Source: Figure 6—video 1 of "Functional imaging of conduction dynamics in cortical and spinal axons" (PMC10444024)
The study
The authors grow primary rat cortical or spinal motor neurons on high-density microelectrode arrays (17.5 µm electrode pitch) and develop a label-free method to reconstruct axon shape and conduction from extracellular action potentials.

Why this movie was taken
It belongs to the validation of the tracking method. It is an electrical map, not microscopy: one motor neuron from embryonic rat spinal cord, in culture. Three sites were stimulated, labelled at the top: I, axon initial segment (±30 mV); II, distal axon on the right (±50 mV); III, distal axon on the left (±40 mV). Each received 60 biphasic pulses at 4 Hz (200 µs per phase), and responses were averaged. Yellow circle: stimulated site. Gray scale: average voltage (black -20, white +10 µV). Blue-to-green lines: paths the authors traced by eye from moving signal peaks, coloured by conduction time. Stimulation can leave an electrical artifact near its site. Frames are 50 µs apart; the printed clock runs from -900 to 10000 µs and appears to restart for each stimulation. Scale bar 200 µm.

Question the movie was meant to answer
Where and when do signals evoked from each site travel, and how do the traced paths compare between sites?

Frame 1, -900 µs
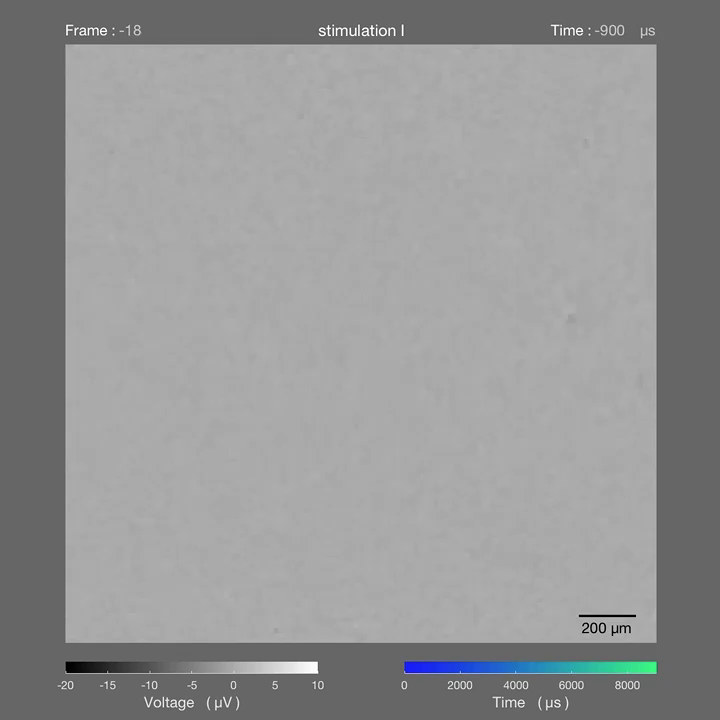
A single embryonic rat spinal motor neuron, with its soma, axon initial segment and branching axon, lies on the electrode array, but it can be seen here only through the currents it makes. In neurons generally, sodium channels packed into the initial segment give it a low spike threshold. When they open, sodium rushes in and leaves a brief negative voltage just outside the membrane, and local current then brings the next stretch of axon to threshold. Thin, probably unmyelinated branches like these carry the spike continuously and slowly, producing signals of only microvolts, so 60 responses are averaged to lift them above noise.

The experiment will first trigger spikes at the initial segment, which should run outward into the branches. It will then trigger them at two distal sites, from which spikes should run back toward the soma and could invade other branches. If all three sites belong to one axon, the paths should overlap.

At 900 µs before the pulse, the neuron shows no time-locked activity: the map is nearly uniform around 0 µV, with no travelling negative peak. Spontaneous spikes may still occur, but averaging would dilute them. The few faint, isolated spots are probably electrode noise or such residues.

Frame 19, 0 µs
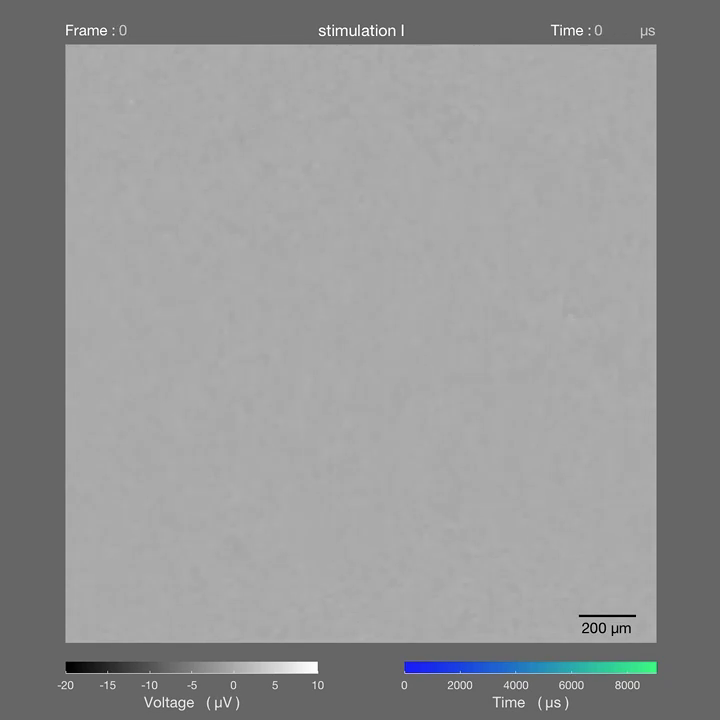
The neuron stays electrically silent on average right up to the clock's zero. No negative peak travels between neighbouring electrodes, and neither a stimulation artifact nor an evoked spike is visible yet. With 250 ms between pulses, sodium channels opened by the previous spike have probably recovered from inactivation, leaving the axon ready to fire again. This quiet baseline means that an organised signal appearing next can be attributed to the pulse rather than to ongoing firing.

One small spot toward the right goes from slightly negative to slightly positive over several hundred microseconds, then nearly fades, without moving along a path. It could be the averaged-down remnant of one or a few spontaneous spikes, perhaps from another cell, or drift at a noisy electrode. Its persistence in one place makes purely random noise less likely, but it is not evidence of conduction.

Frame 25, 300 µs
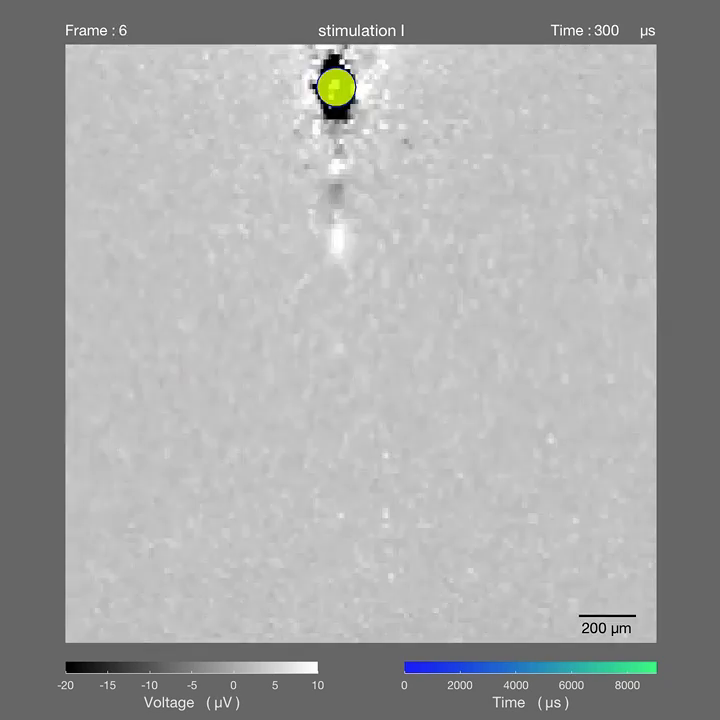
The initial segment has probably fired, and a spike may already be running down the main axon. About 370 µm from the stimulated site there is a local negative patch, and a stronger positive one lies ahead of it at about 540 µm. That order fits a travelling spike: sodium entering the active stretch makes the outside negative, while current leaving the still-resting axon ahead makes it positive and depolarises that membrane toward threshold. From a single clear frame I cannot yet prove movement. A local artifact remains possible, and shifting of the pair along the same line would settle it.

The field-wide positive voltage at 100–200 µs is stimulation artifact, since it reached electrodes far from the site almost at once, and it hides when the spike began. By 300 µs it has largely cleared, leaving the saturated negative patch around the site, where artifact and initial-segment current cannot be separated. No distal branch yet shows a clear response.

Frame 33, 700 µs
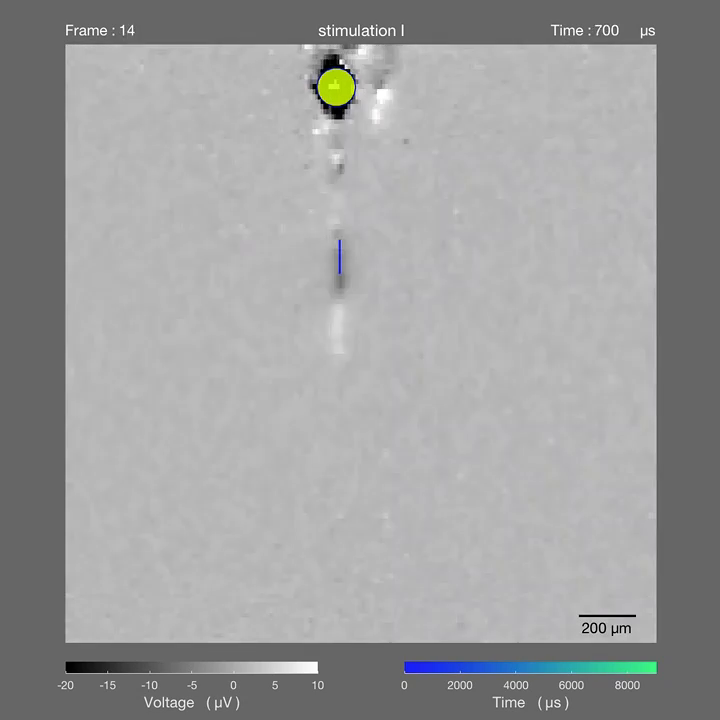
A spike is now clearly travelling down the main axon away from the initial segment, which settles the doubt at 300 µs. The negative patch, marking sodium entry, moves from about 370 to 510 to 640 µm from the stimulated site at 300, 500 and 700 µs. The positive patch stays ahead of it, as expected if current leaving the resting axon brings each next stretch to threshold. A fixed artifact would not shift this way. The speed is near 0.7 m/s, roughly steady, which suits an unmyelinated axon.

The first traced segment, about 540–660 µm out, begins only where the peak is clear of the artifact, so the proximal axon is conducting but untraced. Only this one path is active so far; no branch has been invaded.

Close to the site, a broad positive halo at 500 µs gives way to smaller positive and negative patches to one side. These may be soma or dendrite currents, but residual artifact is equally possible.

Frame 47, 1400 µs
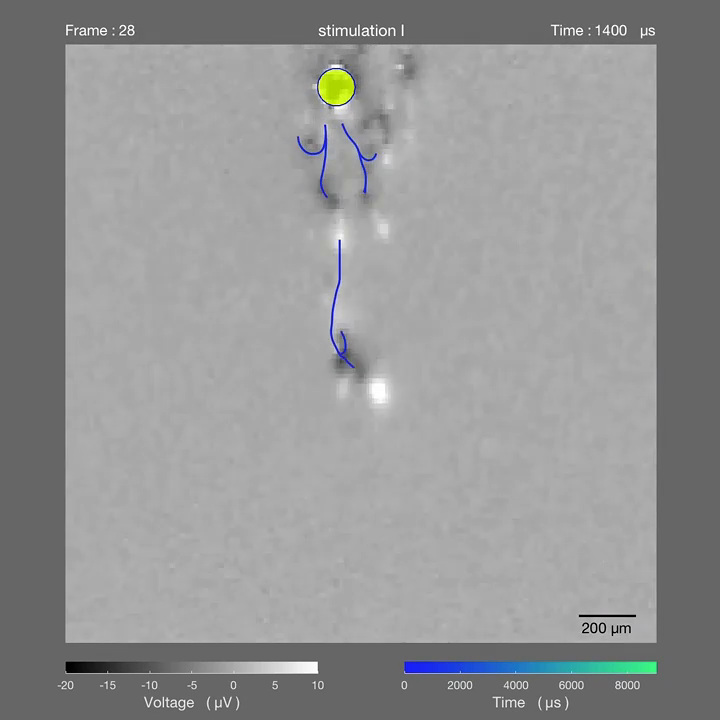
The main axon's spike reaches a probable branch point about 930 µm out, and stalls there. Up to 1100 µs it keeps its earlier pace, about 0.6 m/s. It then creeps forward only a few tens of micrometres by 1300 µs, while the negative signal becomes strong and compact. Two positive patches appear ahead, the traced path splits, and by 1400 µs the spike is moving down one oblique daughter. Feeding several branches probably loads the spike with extra membrane to charge, so it waits until enough sodium current builds up. A local swelling could do the same.

From about 900 µs, a second, later set of spikes leaves the region of the initial segment along two paths flanking the main axon, each with a short side branch, at roughly 0.4–0.8 m/s. When this neuron fires spontaneously, the main axon and both flanking paths start together from the soma region, so they are probably its sister branches. The pulse may have fired the main axon directly, leaving the spike to run back to a common junction before entering its sisters, which would explain their lateness. Untraced patches off to one side lie where the spontaneous spike gives little signal, so a neighbouring axon may have been caught too.

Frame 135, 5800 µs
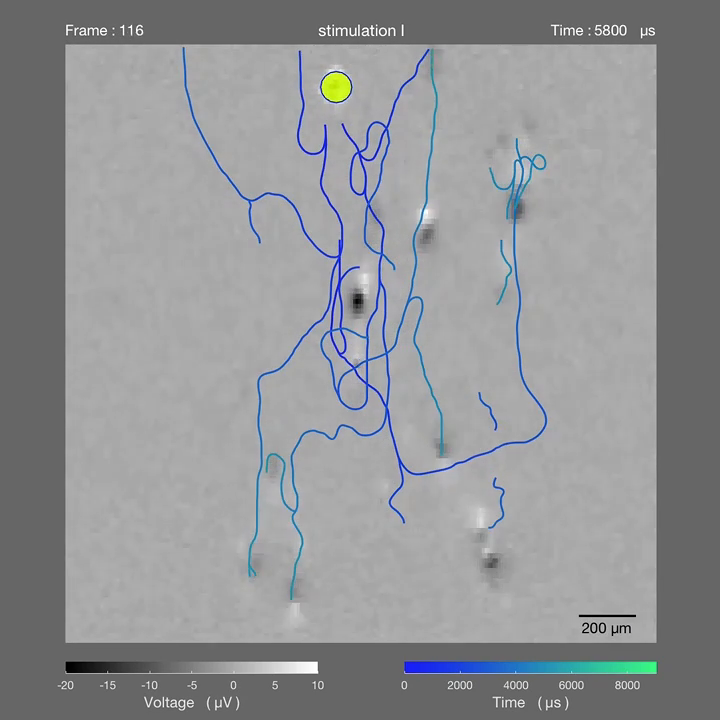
The spike has spread into a wide arbor, and most of its fronts still advance independently. After its pause, the main axon recovered to 0.5–0.65 m/s, turned back on itself, and reached a terminal tuft near 5 ms. At about 2.7–2.9 ms its signal was very strong and compact, with two positive patches ahead and separate traced pieces nearby. This repeats the pattern at the first branch point, so it is probably a second one where extra membrane must be charged. A left-hand fork looked similar.

The two sister branches now extend over a millimetre, so they are axonal rather than dendritic. One sends an oblique daughter out to the edge of the map by about 4000 µs. Two of their lower branches run at about 0.3–0.5 m/s, slower than the main axon, probably because they are thinner.

Some strong fronts probably belong to other cells. One climbs untraced through the centre at about 0.4 m/s, patches drift right of centre at 3–4 ms, and another appears at the lower right after 5 ms. This neuron's spontaneous spikes leave little or no signal in those places, so the pulse probably recruited neighbouring axons as well. Traced fronts that run back toward the stimulated site fit looping branches, without any reflected spike.

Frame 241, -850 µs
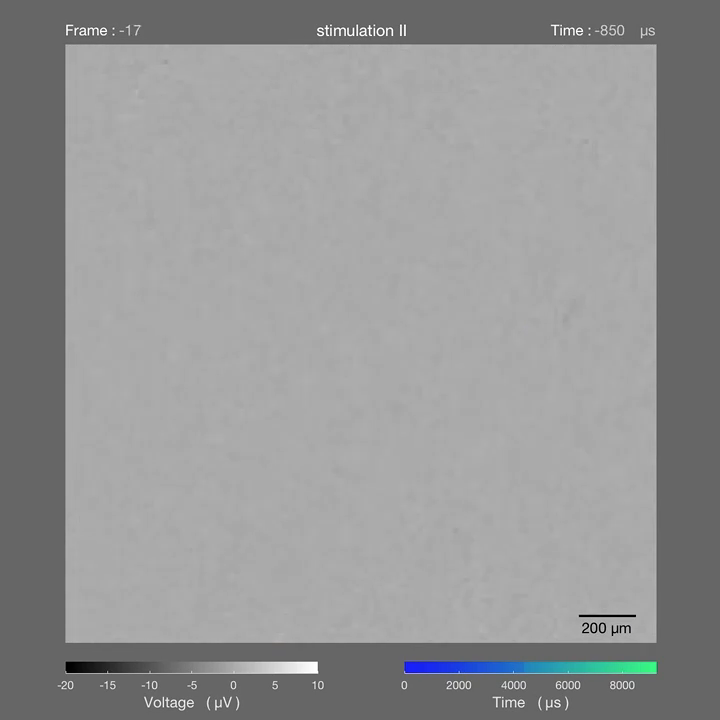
The last spikes run out along the longest branches, and nothing restarts after them. Most fronts have faded by 7500 µs. One outlives them: the lower right branch turns inward at about 0.3 m/s, slows to below 0.2 m/s around a hook between 7500 and 8500 µs, then speeds up again. A short spur splits off at the hook near 8000 µs, so extra membrane at a small branch point probably causes the delay. By 10000 µs the average map is quiet.

Sodium-channel inactivation behind each front probably stops spikes re-entering, so they end at terminals; some branches may instead leave the mapped area or fall below noise. The tuft is not wholly terminal, as I had called it: late paths descend from it beside the parent axon. Recurrent branches seem likelier than reflection, since these paths diverge from the parent.

The clock has restarted for stimulation II, the right distal axon. At -850 µs the neuron again shows no time-locked activity, giving a clean baseline. Backward conduction is still untested.

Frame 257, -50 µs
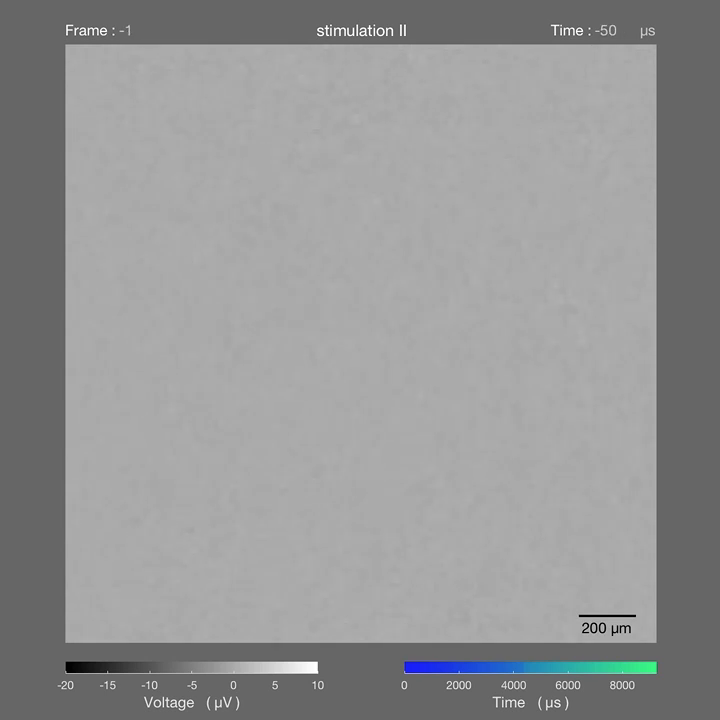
The neuron stays silent on average up to 50 µs before the second pulse. No negative peak moves between neighbouring electrodes, and no stimulation artifact is visible yet. As before the first stimulation, any spontaneous firing is not locked to the pulse, so averaging would remove most of it. The axon has probably returned to rest, with its sodium channels recovered from inactivation.

One faint spot toward the right is slightly negative from -850 µs, reaches about -1 µV near -500 µs, and is gone by -50 µs without moving. It stands clear of the background flicker and sits where a similar spot appeared before stimulation I. That place was no noisier than its surroundings late in that recording, so the remnant of a stray spike, perhaps from another cell, is at least as likely as a bad electrode. Neither would be conduction.

This quiet matters for the test to come: organised signals spreading from the right distal axon after zero could be credited to that pulse, once its artifact is set aside. Nothing here yet shows whether the axon conducts backward.

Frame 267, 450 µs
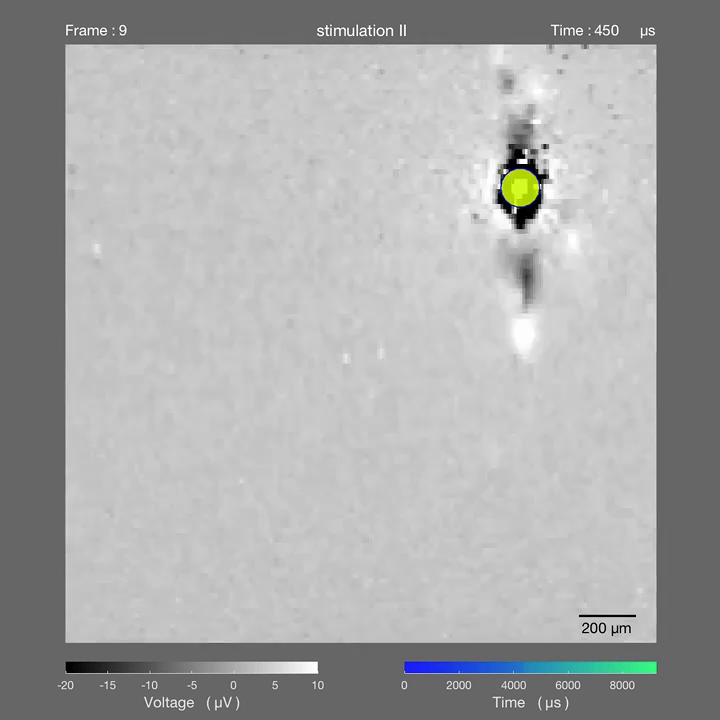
The pulse has probably fired the right distal axon directly, and a spike seems to be leaving along it. On one side, sodium entry makes a negative patch about 320 µm from the site, with a stronger positive patch at about 520 µm, where outward current is probably bringing resting axon toward threshold. Both shift outward by only about 25–35 µm between 350 and 450 µs. That suggests roughly 0.3 m/s, but the step spans only about two electrodes, so the speed is tentative.

A directly excited axon normally fires both ways, because membrane on either side is at rest. Weaker negative and positive patches do appear on the opposite side, but they lie beyond the tuft where this neuron's axon ended in stimulation I. Its spontaneous spikes leave no signal there either, so another neuron's axon or residual artifact is likelier. A positive patch off to one side also lies outside the known arbor.

Artifact floods the field at 150 µs, hiding spike onset, and still saturates around the site. No path is traced yet, and backward conduction to the initial segment remains unshown.

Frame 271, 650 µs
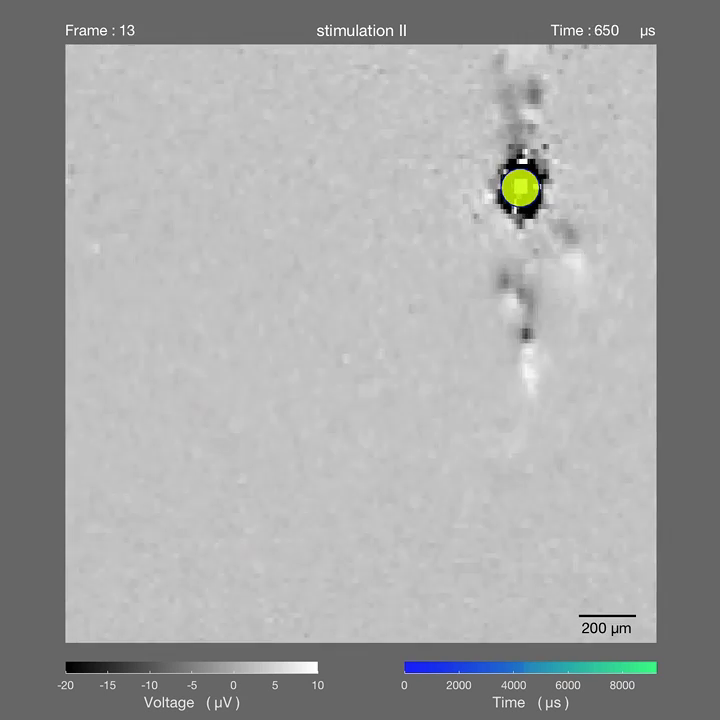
The spike evoked at the right distal axon is now clearly conducting, and the pulse seems to have fired other processes too. On the main one, the leading positive patch moves from about 515 to 600 to 645 µm from the site at 450, 550 and 650 µs, averaging 0.6–0.7 m/s, so my earlier 0.3 m/s was too slow. Negative voltage follows, but a compact negative spot appears about 510 µm out and stays there for 100 µs. Locally dense sodium current at a varicosity or branch point is possible.

An oblique process also fires: its positive patch advances at roughly 0.3 m/s and a negative one takes its former place, making artifact unlikely. This neuron's spontaneous spikes never enter that line, so it is probably another neuron's axon caught by the pulse rather than a side branch. A third pair beside the main process hardly moves, so it remains uncertain.

On the opposite side, negative voltage replaces positive about 340 µm out, again outside the neuron's known arbor, so it does not show that this axon fired both ways. The brief halo at 550 µs surrounds the site like the one in stimulation I, so both are probably artifact. Arrival at the initial segment remains unshown.

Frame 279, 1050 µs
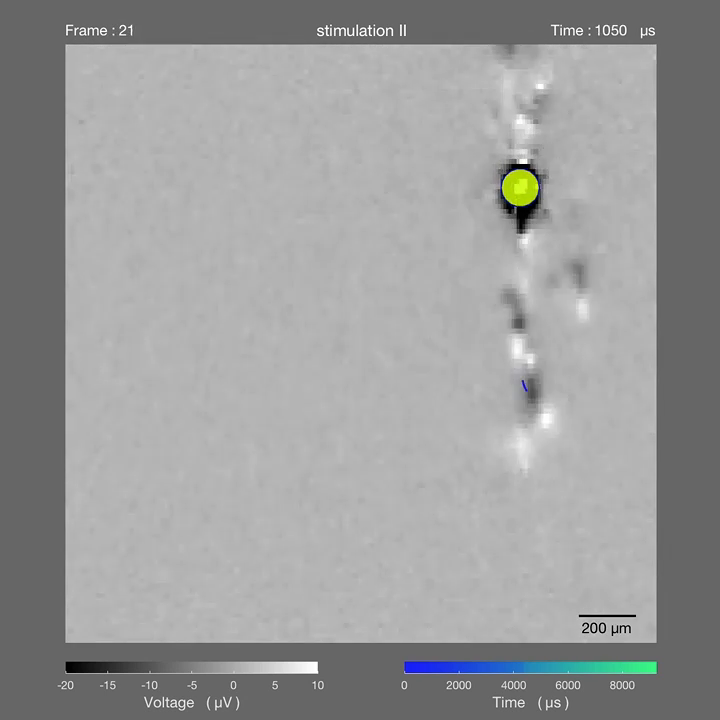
The spike evoked at the right distal axon keeps conducting, and several fronts now run side by side at different speeds. In the fastest, sodium entry moves from about 510 to 710 µm from the site, roughly 0.5 m/s, so the compact spot I thought might be a fixed hot spot was only briefly still. Its leading positive patch divides in two at 950 µs, about 800 and 920 µm out. Current is probably loading two processes, which could be two branches or two neighbouring axons; no stall shows yet. The first trace starts beside this front, along the course the right axon took in stimulation I.

The pair I called uncertain is a second spike: its negative and positive patches both advance about 150 µm, near 0.4 m/s. It may occupy a thinner parallel branch, or another neuron's axon recruited by the pulse. The oblique process, which lies outside this neuron's spontaneous map, conducts at a similar speed.

On the opposite side, negative voltage reaches the map edge about 480 µm out. That is well beyond the tuft, so it probably belongs to another recruited axon. Arrival at the initial segment is still unshown.

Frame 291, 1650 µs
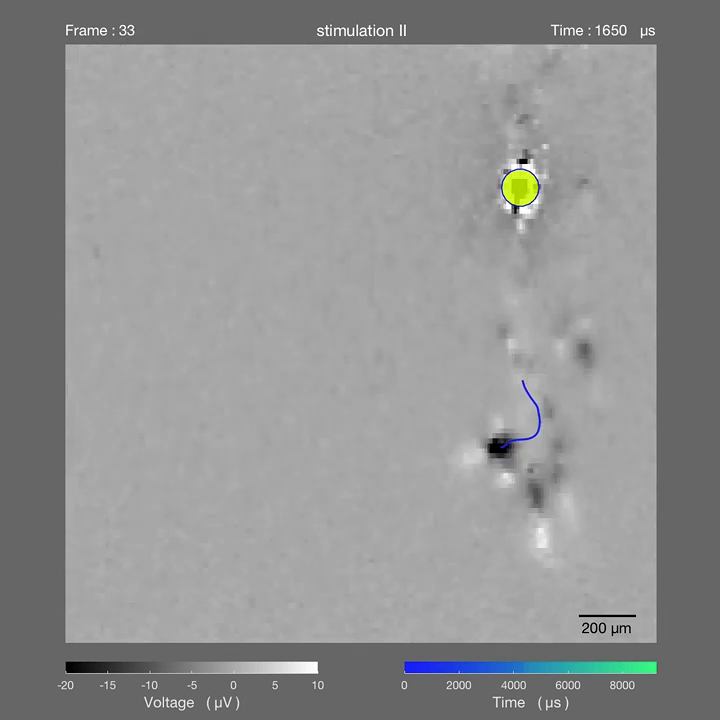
The spike evoked at the right distal axon has separated from at least two neighbouring fronts, so the two positive patches seen at 1050 µs did mark two processes being charged. One front continues straight away from the site at about 0.5 m/s, and a weaker one runs beside it at about 0.4 m/s. Neither lies on the arbor drawn by stimulation I or by this neuron's spontaneous spikes, so they are probably other neurons' axons. The traced spike instead turns sharply, back along the right axon of stimulation I. Beyond that turn, about 900 µm out, a strong positive patch stays nearly fixed at 1350–1450 µs, then becomes a compact, saturated negative one by 1650 µs. Current probably charges this membrane for 200–300 µs before its sodium channels open together. This is the same place where stimulation I was strong at 2.7–2.9 ms, which supports a local feature such as a branch point; dense sodium channels or close electrode contact could look similar.

The oblique process conducts steadily near 0.45 m/s. The second spike slows and fades about 530–600 µm out, perhaps in thin processes or on reaching refractory membrane. Opposite the site, signals fade near the map edge. Arrival at the initial segment is still unproven.

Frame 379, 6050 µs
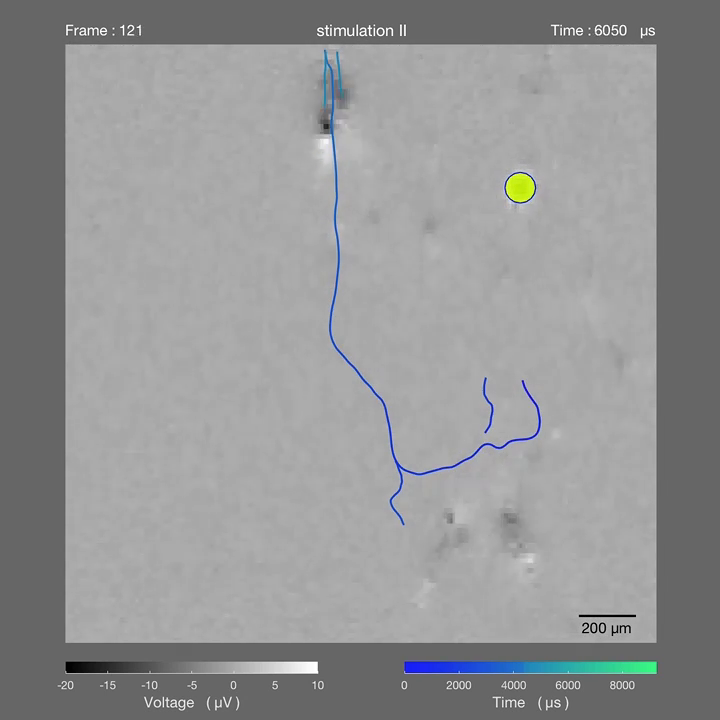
The spike evoked at the right distal axon runs backward along stimulation I's main axon to the initial-segment region. From the strong site at 1650 µs it covers roughly 1.9 mm at about 0.55 m/s, with the positive patch ahead. It becomes strong again at I's first branch point near 3250 µs. It then passes within an electrode spacing of where site I lies, near 4800 µs, and leaves the map beside it near 5000 µs. A short branch traced from near the strong site, and a second side branch farther on, fire as it passes.

About 800 µs later, two fronts come back in at that edge and descend on either side of the main axon, positive patch leading. They take the two sister branches that fired late in stimulation I. The spike probably reached a common junction near the soma and entered them in the normal outward direction, while the main axon, still refractory, stays silent. In models of motor neurons, a spike arriving from the axon is delayed where it meets the load of the soma (PMC4325909), which could explain the wait.

Another, untraced front comes down from the stimulated side after 3 ms and then divides in two below the traced axon. Nothing in this neuron's arbor matches its whole course, so it is probably another neuron's axon.

